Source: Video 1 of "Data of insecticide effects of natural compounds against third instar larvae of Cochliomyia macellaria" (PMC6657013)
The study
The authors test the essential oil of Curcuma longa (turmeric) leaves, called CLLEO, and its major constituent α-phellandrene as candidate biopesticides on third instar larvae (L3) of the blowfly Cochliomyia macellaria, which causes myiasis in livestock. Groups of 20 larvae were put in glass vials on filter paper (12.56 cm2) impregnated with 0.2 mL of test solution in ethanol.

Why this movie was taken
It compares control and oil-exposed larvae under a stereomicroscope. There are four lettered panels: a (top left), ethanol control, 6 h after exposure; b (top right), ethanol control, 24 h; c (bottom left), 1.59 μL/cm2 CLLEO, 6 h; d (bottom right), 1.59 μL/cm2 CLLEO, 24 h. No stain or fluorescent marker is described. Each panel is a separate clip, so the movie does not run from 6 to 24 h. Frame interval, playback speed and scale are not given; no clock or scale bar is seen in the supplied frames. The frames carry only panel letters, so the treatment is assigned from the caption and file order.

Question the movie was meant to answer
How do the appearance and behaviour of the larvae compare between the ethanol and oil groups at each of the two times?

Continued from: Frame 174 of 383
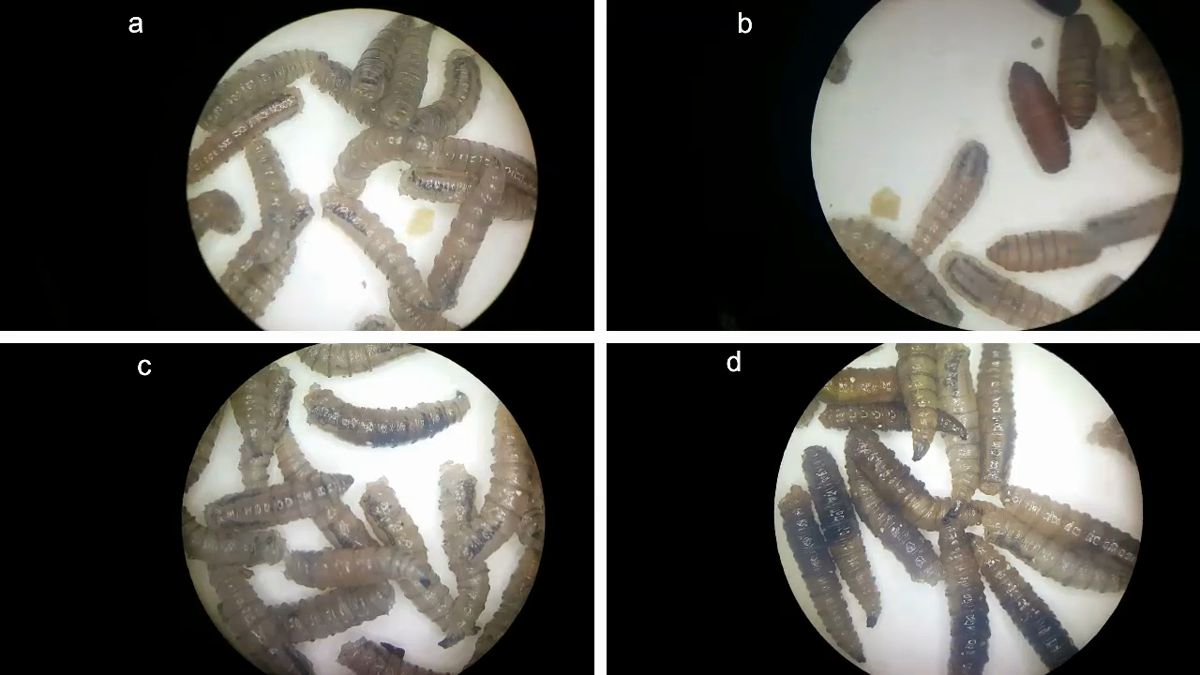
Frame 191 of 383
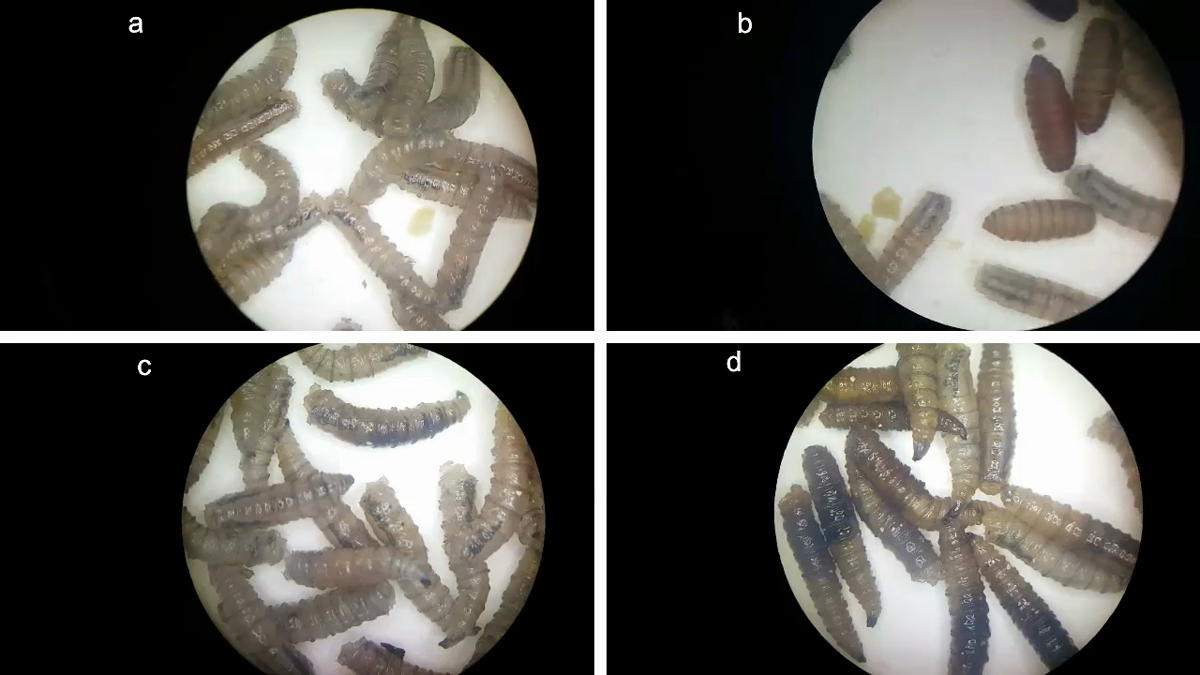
The 24 h ethanol larvae are dispersing with sustained forward crawling. In b, the open-ground larva follows its front out of view, while the lower one also crawls outward; both leave blunt rears trailing, with the probable tracheal trunks visible as paired lines. A third larva quickly sweeps its rear, also showing paired lines, from the light-brown ringed body to the tanned barrel. The ringed body tilts at this sweep, then swings back beside the larva's flank without reshaping, consistent with passive pivoting early in pupariation.

At 6 h, a control in a withdraws the front that bridged to the cluster, another curls an end at the cluster, and a third hooks into an arch, so flexible steering persists.

In c, the upper-edge larva pushes its front right across its neighbour's back and then begins to draw it back. A second larva beside it at the edge shifts inward and turns slightly; with most of it hidden, it could be moving itself or being pushed. In d, the pale edge larva changes angle and bends, while the darkened ones stay fixed.

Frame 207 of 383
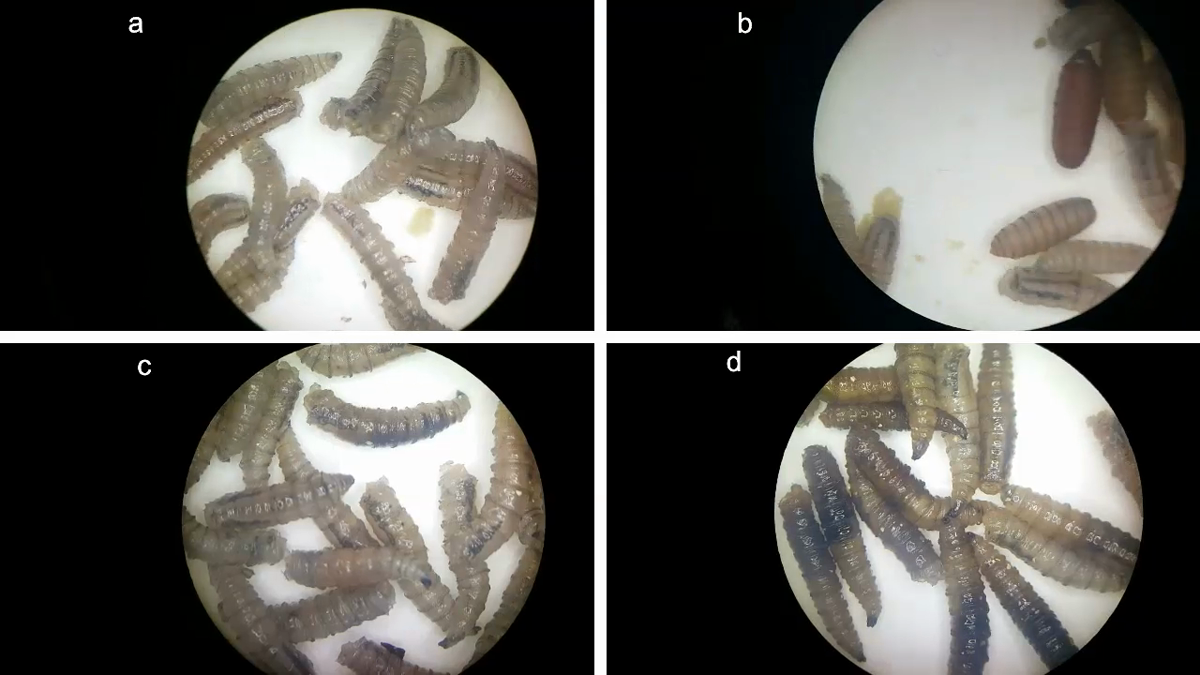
The 24 h ethanol larvae keep exploring among neighbours that are pupariating. In b, a slender, tapered front pushes in quickly from the edge, touches the lower larva's rear beside its probable tracheal trunks, then broadens and lies in the gap below the light-brown ringed body. It could be another animal, or the lower larva doubling back, since the connection is out of view. The ringed body had already tilted as the other larva's rear drew off it; it then holds its stout shape as the newcomer arrives, so it still looks immobile. That rear slides along one end of the tanned barrel and withdraws while another larva curls against the barrel's far end, and the rigid barrel pivots between them. At 6 h, a control in a extends a fine front into open ground, and the arched one straightens.

In c, the upper-edge larva swings its front back off its neighbour and out over the paper, reversing its earlier sweep, and the second edge larva settles back; the rest hold posture. In d, only the pale edge larva tilts, slightly inward this time.

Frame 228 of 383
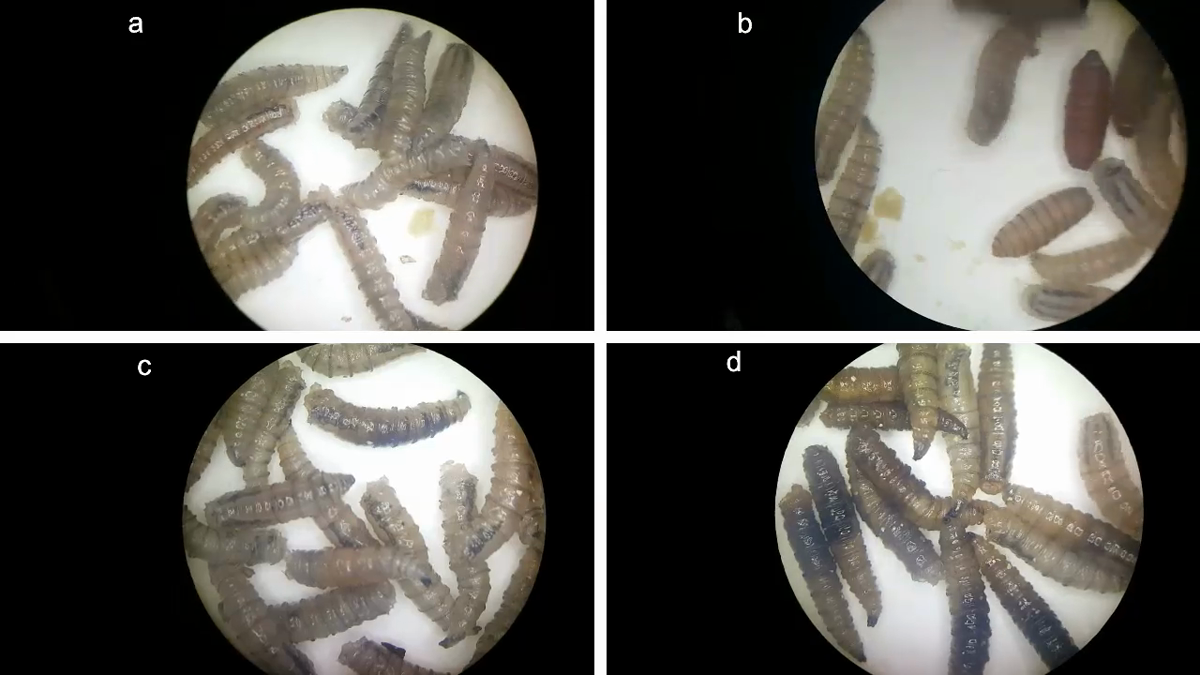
The 24 h ethanol larvae keep coupling probing to locomotion while their stouter neighbours stay rigid. In b, the larva below the light-brown ringed body pushes its fine, dark tip beneath it, then withdraws and broadens, as hydrostatic extension followed by contraction would produce. Another larva swings its blunt rear, with the probable tracheal trunks, down to the ringed body and quickly back to the tanned barrel. The ringed body keeps its shape throughout, still consistent with early pupariation. Tapered larvae also crawl in along the far edge. Another arrives from above, its far end passing the nearly black body, and bends from side to side; at the end a dark, fast-moving body sweeps across behind it, probably one more larva. At 6 h, a control in a bends into a deep hook and another stretches upward.

In c, the upper-edge larva extends its dark-tipped front over the paper, then brings it back to its neighbour. In d, the pale edge larva swings well inward and rolls until paired lines show at its blunt end, so this is probably its rear. The darkened larva beside it rocks and settles back without shortening, as a pushed body would; the others stay still.

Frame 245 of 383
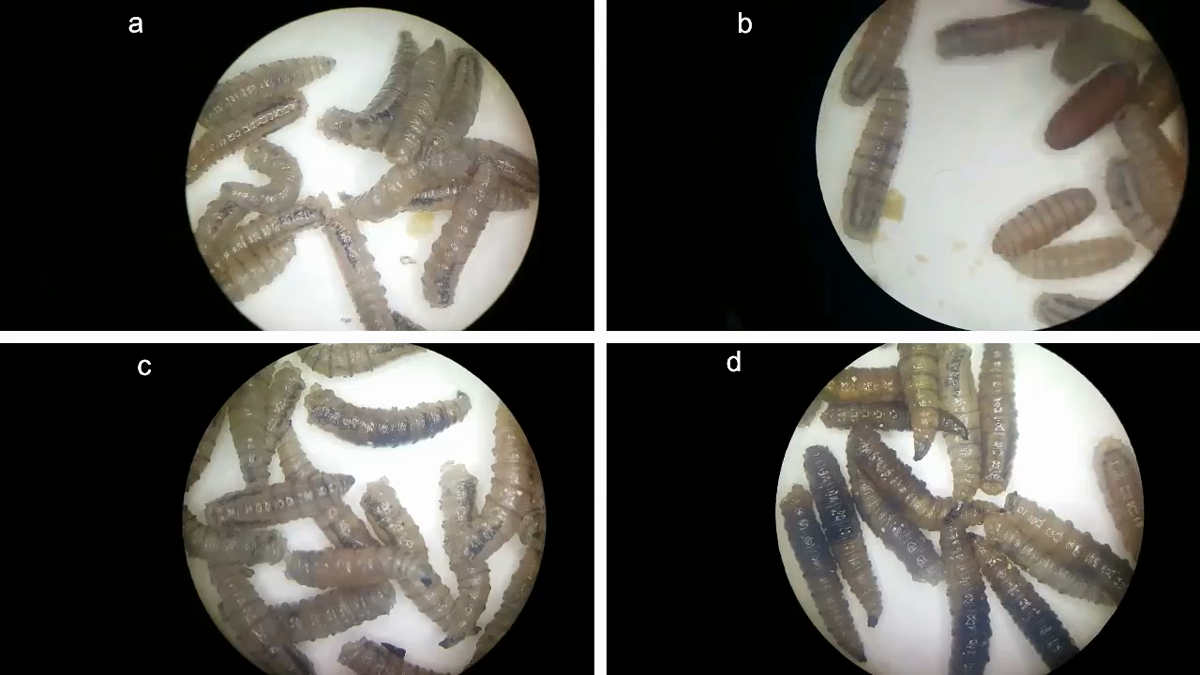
The 24 h ethanol larvae keep crawling along and over each other, with body-wall muscle and hydrostatic pressure driving both strides and bends. In b, two larvae along the far edge move head-to-tail: the leader draws off its blunt rear, with its probable tracheal trunks, and the follower's narrow front advances behind it as its own rear comes into view. Another larva climbs over the tanned barrel, bends and slides down its side. The barrel then swings obliquely without changing shape, as expected of a rigid puparium pushed from outside. The newcomer below the ringed body is now short and stout with both ends apparently visible, favouring a separate animal. The upper larva swings quickly from upright to horizontal, while the larva that swept in behind it curves down towards the barrel. At 6 h, controls in a bend and stretch.

In c, the upper-edge larva lengthens its front and turns it over its neighbour's back, a reach that needs working muscle. In d, the pale edge larva draws back outward while an adjacent darkened larva rolls, then pivots and stays displaced. With no peristalsis of its own, that darkened larva was probably pushed; the rest stay still.

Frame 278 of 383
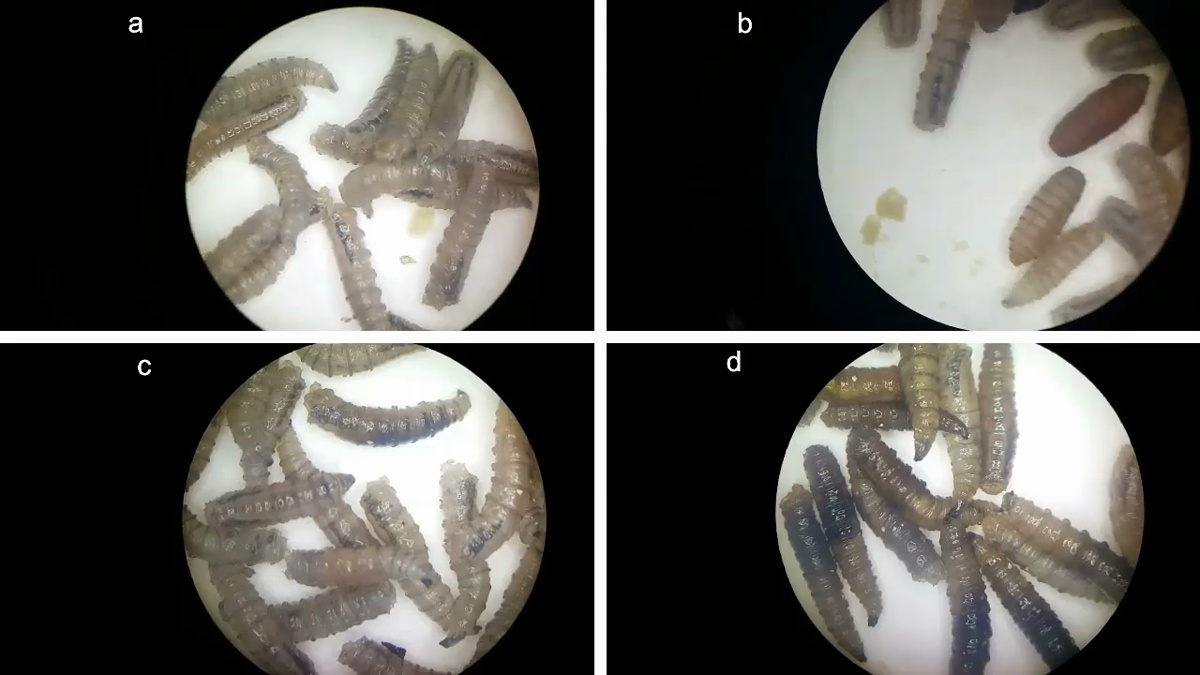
The 24 h ethanol larvae still shorten and re-extend actively, even when they briefly look as compact as a pupariating animal. In b, the short, stout newcomer tucks beneath the light-brown ringed body, then pushes out a fine, dark-tipped head, curves and straightens. That reversible shape change shows its stoutness was muscular contraction, with the body wall still soft enough to re-extend. The ringed body instead pivots without reshaping as another larva's blunt rear meets it, draws back, returns and withdraws again, reinforcing its probable early pupariation. The far-edge larva steadily draws its rear away in forward crawling, while the tanned barrel only swings slightly. At 6 h, the hooked control in a unbends to reach the cluster, another retracts its pointed front into a broad end, and a third curls its tip.

In c, the upper-edge larva keeps its front stretched over its neighbour, then shortens and bends it across to the neighbour's far side, so its slow activity continues. In d, the pale edge larva slips outward again, while the darkened larvae stay still; in those, paralysis and death remain indistinguishable.

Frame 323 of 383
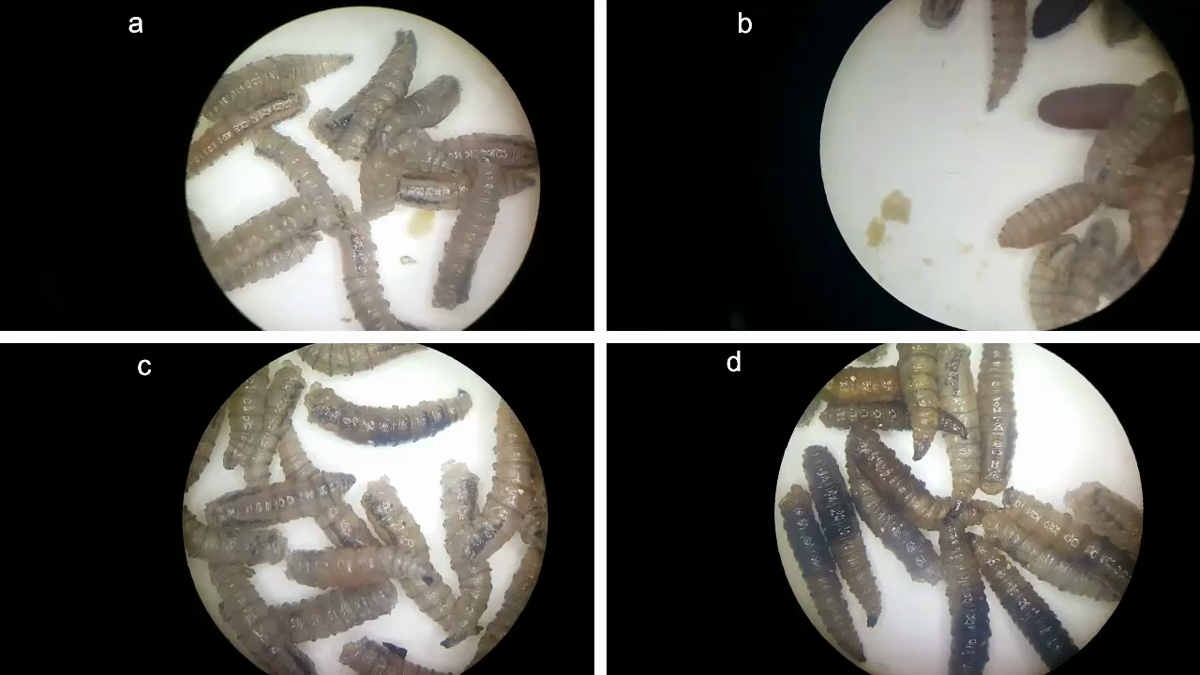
The 24 h ethanol larvae are still crawling and bending among their pupariating neighbours. In b, the upper larva draws its rear almost out of view, a tapered front pushes in beside it, and another larva briefly shows its blunt end, with probable tracheal trunks, at the opposite edge. The larva below the light-brown ringed body stretches outward, bends its front into an arc, then rolls until the paired lines at its rear face up. Late and quickly, a large larva sweeps in and climbs across one end of the tanned barrel. The barrel has already swung toward horizontal, and the ringed body pivots later; neither reshapes, again fitting passive displacement. A smooth, very dark body comes into fuller view above, perhaps an older puparium. At 6 h, a control in a lengthens to overlap its neighbour, while cluster members bend and separate.

In c, the upper-edge larva swings away from its neighbour, shortens and hooks its dark tip over the paper, clear one-sided bending at 6 h. In d, the pale edge larva stays near the edge, then swings well inward over its neighbour, and the second body at the opposite edge returns. The darkened larvae do not crawl or bend.

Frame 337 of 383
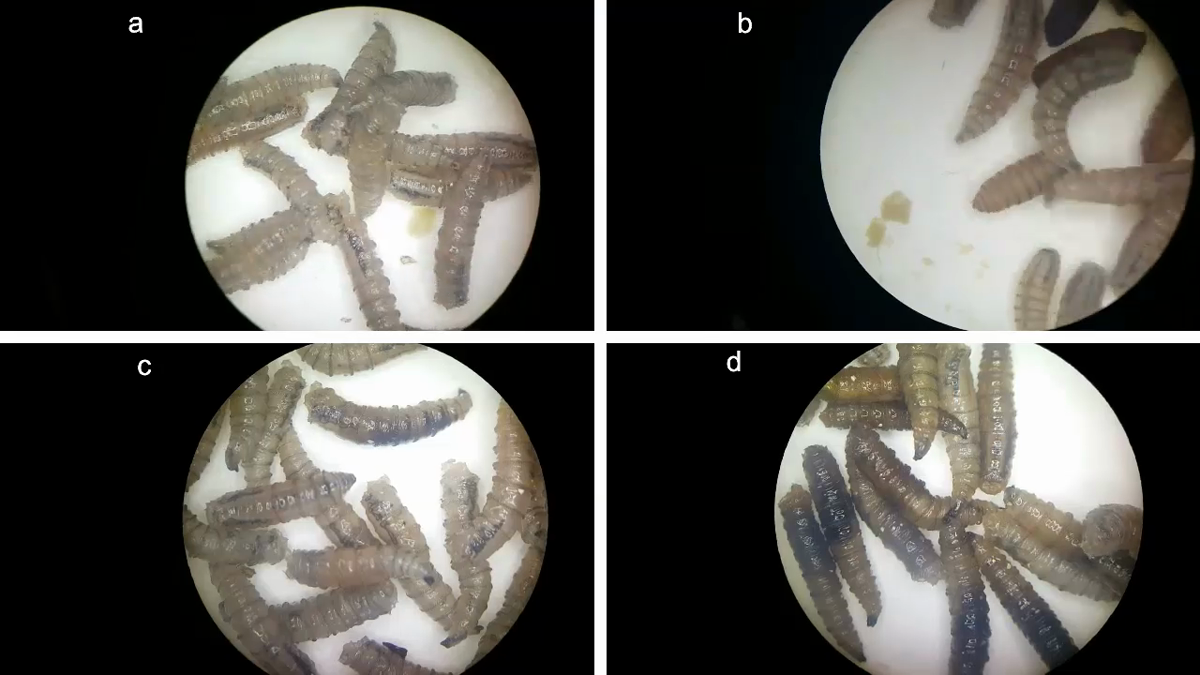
The 24 h ethanol larvae still alternate one-sided bending with hydrostatic reach, and they run into neighbours as they do so. In b, the upper larva hooks its narrow front sideways, then straightens and pushes it further into the open. The large larva slides off the tanned barrel and arches until its thinned end rests against the ringed body. Late and quickly, another larva pulls a dark-tipped front away from the lower group and swings across to the ringed body, which pivots only slightly and keeps its shape. The barrel is tilted as the larva slides off it. A ringed brown body comes into view behind, adding to the evidence for staggered pupariation. Two neighbours below now show separate blunt rears with paired lines. At 6 h, controls in a withdraw and blunt their extended fronts.

In c, the upper-edge larva keeps its dark tip hooked out and turns it back towards its neighbour. In d, the pale edge larva raises its end over its neighbour until it is seen almost end-on as a rounded, folded face, then holds it there. Lifting and holding in this way fit active muscle better than an outside push, while the darkened larvae essentially hold posture.

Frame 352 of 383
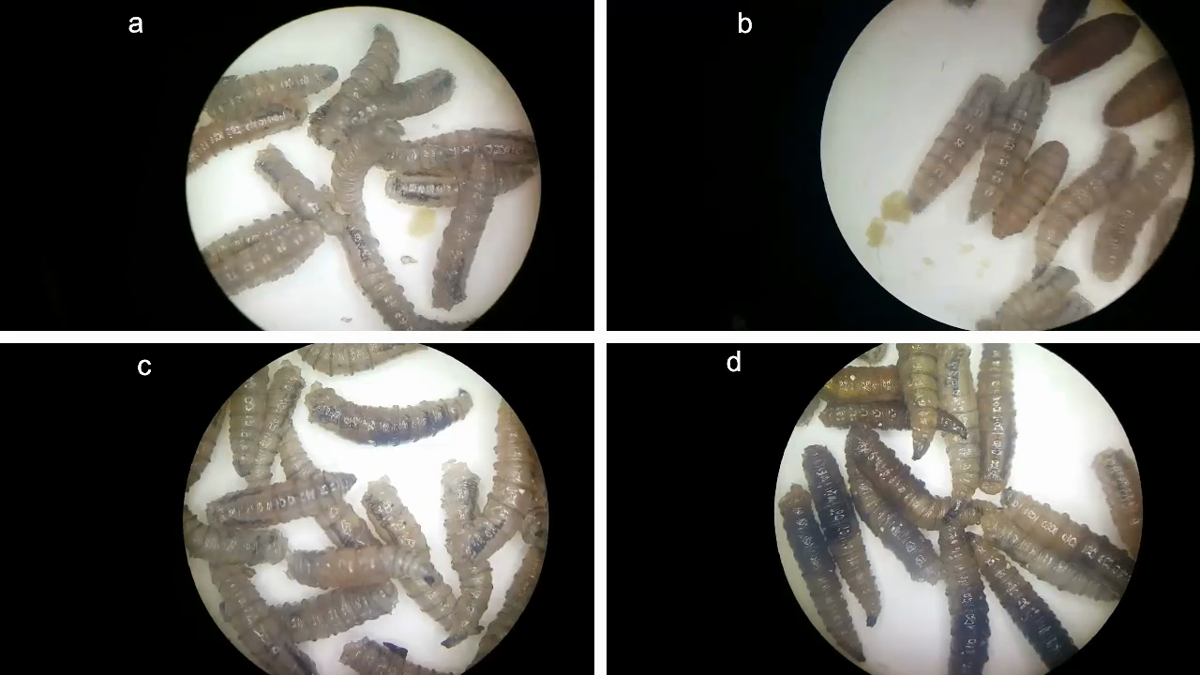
The 24 h ethanol larvae advance side by side, sorting the group into crawlers and rigid, pupariating bodies. In b, the arched larva straightens, pushes its narrow front against the light-brown ringed body, draws back and blunts, then re-extends beside the upper larva. That larva strides on until its dark tip reaches a pale fragment, and both rears follow into view. A third larva swings its tapered front beneath the ringed body and on to a neighbour's blunt rear, which then tilts, while another unbends nearby. The ringed body pivots between them without reshaping, so passive displacement still fits. As crawlers clear the barrel, two tanned bodies, one smooth and one still faintly ringed, lie exposed beside a nearly black one, strengthening the case for staggered pupariation. At 6 h, a control in a withdraws its pale, extended end.

In c, the upper-edge larva straightens its hooked front and lays it back against its neighbour, so it can release a bend as well as make one. In d, the pale edge larva lowers and withdraws its raised end, then swings upright and shows its segments, while the darkened larvae stay still. An outside push becomes less likely with each such reversal.

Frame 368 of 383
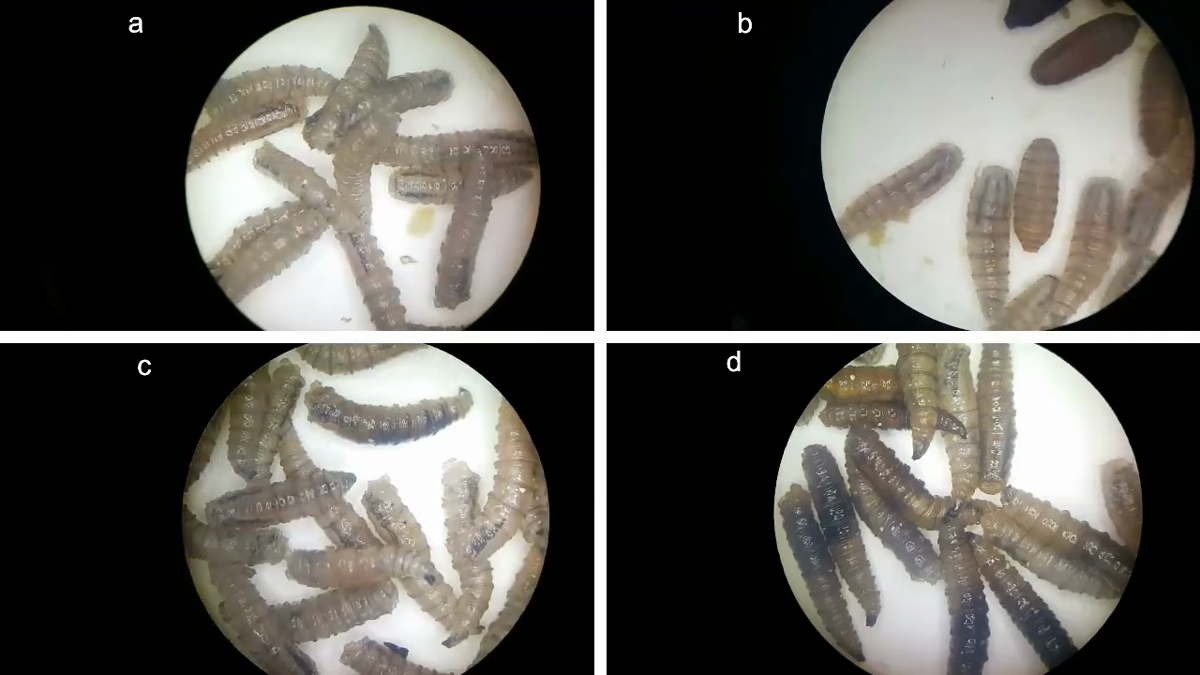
The 24 h ethanol larvae crawl off roughly in parallel, and the pupariating body they leave behind stays put, so its earlier pivots now look more clearly passive. In b, the light-brown ringed body turns upright while larvae press on either side, then keeps its place and shape as they stride past. This supports early pupariation: shortened, but still ringed and much paler than the smooth, dark bodies nearby. One larva presses its dark tip to the pale fragment, then crawls over it and outward. The next shortens and hooks its tip, extends, blunts, then lengthens again with its rear drawn along, showing repeated peristaltic strides. A third advances similarly. A tanned barrel swings upright beside a bending larva without reshaping. At 6 h, a control in a straightens its curled end and cluster members shift.

In c, the upper-edge larva slowly curves its dark tip in towards its neighbour, a smaller movement than before, and the others hold posture. In d, the pale edge larva slips slightly outward; the darkened larvae stay still, so in those paralysis and death remain indistinguishable.

